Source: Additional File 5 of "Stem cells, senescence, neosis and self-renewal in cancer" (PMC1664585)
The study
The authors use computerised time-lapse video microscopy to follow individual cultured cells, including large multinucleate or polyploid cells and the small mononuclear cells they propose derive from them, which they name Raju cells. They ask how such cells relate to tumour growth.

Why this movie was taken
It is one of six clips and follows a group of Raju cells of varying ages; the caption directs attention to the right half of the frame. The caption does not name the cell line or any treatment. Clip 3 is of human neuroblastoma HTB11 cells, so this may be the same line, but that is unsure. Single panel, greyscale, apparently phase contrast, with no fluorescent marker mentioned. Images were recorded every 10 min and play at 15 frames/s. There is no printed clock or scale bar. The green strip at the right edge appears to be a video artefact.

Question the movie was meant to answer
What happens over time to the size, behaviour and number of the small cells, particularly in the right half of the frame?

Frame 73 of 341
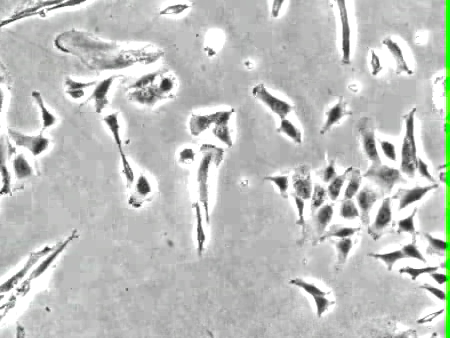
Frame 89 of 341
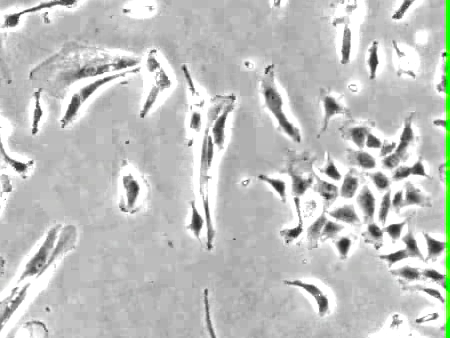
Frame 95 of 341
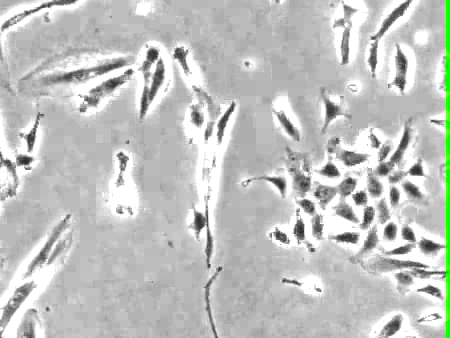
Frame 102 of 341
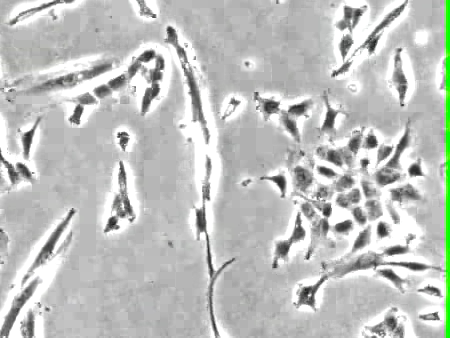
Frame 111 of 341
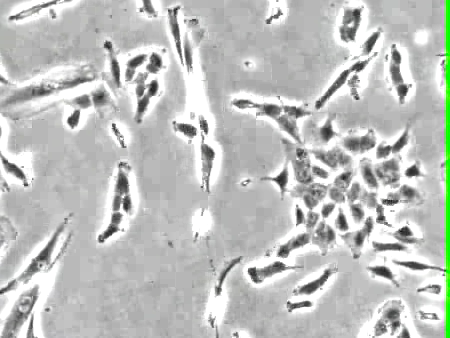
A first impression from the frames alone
Two visible cells become one body, which then shows four or more compact units plus a detached piece. The long thin cell withdraws onto its neighbour by 88-89, the joint body turns refractile at 95, sheds a small dark piece by 102, and by 111 is a chain of at least four units; another unit breaks off by 120. This rise from two to about five is too many for simple separation of the original two visible cells. One or more divisions during the refractile phase, hidden cells in the originals, or fusion followed by a multipolar division could account for it. Because the group is isolated, it is a cleaner test of partitioning versus mitosis than the crowded patch.

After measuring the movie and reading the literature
Three joined cells, not two, become six
A small isolated group that looked like two cells turning into five is really three touching cells that round up within about an hour and a half and come out as six, which one ordinary two-way division each would explain, although no division was directly visible.

The first reader saw an isolated long thin cell join the cell at its tip, turn bright and reappear as about five units. The rise is real, but the counts are wrong: in this one group, three cells become six. First, what could not be shown: no spindle or furrow was seen in any of the three founders, because the halo is saturated white, and there are no nuclear or membrane labels.

The 'long thin cell' is two cells end to end, with a bright gap from about frame 5-7. By frames 82-87 there are an upper spindle, a lower diamond and the tip neighbour, separated by bright gaps at frame 84. All three brighten in sequence, at about 83-88, 89-91 and 91-92. Six dark bodies are present by 104-113 and all six can be followed to about frame 140. The 'small detached piece' is one of them and is of ordinary size. Two of the six later become two cells, so those two are not empty lobes.

Six from three is what one two-way division each would give, and clip 4 shows such a division taking about 90 minutes. Segment counts in the whole frame rise at the same time, though that count is crude. I put this explanation at about 70%.

Several measurements do not help it. Rounding is a poor sign of mitosis: of six other roundings followed in this family only one gave two cells; the tip cell rounded four times without dividing. Visible area rises 1.2- to 1.5-fold, but falls at the loosest threshold, and the tip cell's area halves across a rounding without division. The pinch at 97-101 could be division or a cell leaving its neighbour. The top body is about twice the size of most others and becomes two by about 162 without full rounding, so a hidden seventh unit, a binucleate founder or a three-way division remains possible. Fusion is untested, but the founders stay distinguishable to 87-89 and brighten one after another.

The codec jump at 119-120 falls after the six bodies are present. No comparable trio was found in the five other movies, four of which were only sampled.

The source caption already reports mitosis of these small cells, the text describes symmetric mitosis, and its only figure is a scheme. Correlated sister cycles and rare fusion with multipolar division are known. What remains is a corrected count: probably ordinary proliferation, made puzzling by a missed third cell.

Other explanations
(1) Unequal contribution: a binucleate founder, a three-way division, or one founder giving more and another none; includes a hidden seventh unit: about 17%. For: tip cell roundings without division could have left it binucleate; top body is 223-273 px against about 80-160 for the others and becomes two at 148-162 with no full rounding. Against: no extra nuclei seen; the bottom unit divides at 148, so a second-cycle division of the top body is possible, and the upper founder was also the largest.
(2) Hidden cells plus separation, with fewer or no mitoses: about 8%. For: one hidden cell was in fact found; rounding is a poor sign of mitosis. Against: only three bodies are visible at 82-87.
(3) Fusion then multipolar division: about 3%. For: the outline is featureless at 92-95. Against: founders remain distinguishable to 87-89 and brighten one after another; fusion is untested without a membrane label.
(4) Non-nucleated lobes or debris for some units: about 1%. 2 of 6 become two; the other 4 persist and move, but nuclei are untested.
(5) Codec or splice artefact: under 1% (bodies persist to about 140).

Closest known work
Nearest, opened: PMC1664585 (source), same movie; its caption already reports mitosis of these small cells. What differs is only the corrected count for one unmentioned group. PMC6303304 (opened): leukaemia cells, sister cell-cycle durations correlated (r = 0.85, mean difference 2.3 h); known near-synchrony of sisters, but sisterhood here is inferred. PMC6721694 (opened): fusion followed by multipolar division in heat-stressed MGC-803 and MCF-7 pairs, spontaneous fusion about 0.2-0.4%; the rival is real but rare there, in other lines. PMC8334289 (opened): giant 4T1 cells giving small cells; founders here are not giants. PMC3521006: opening of abstract only. Sundaram et al. 2004 did not turn up and was not read. Nothing of general interest is left as new.

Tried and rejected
Component counts: touching cells merge. Watershed totals: change with the seed setting and include flecks, so bodies were identified by position. Bright-range stretch for furrows: saturated. Rounding as a mark of mitosis: 1 of 6 other roundings followed gave two cells. Area as a test: the true division of the bottom unit goes from 136-167 to 249-332 px, but growth lies between, and the tip cell halves without dividing; the rise for the trio is 1.2- to 1.5-fold, and reverses at the loosest threshold. Neck profile at 92-104: cannot tell division from cells parting. My first-draft statement that mid-right splits at 158-162 was wrong.

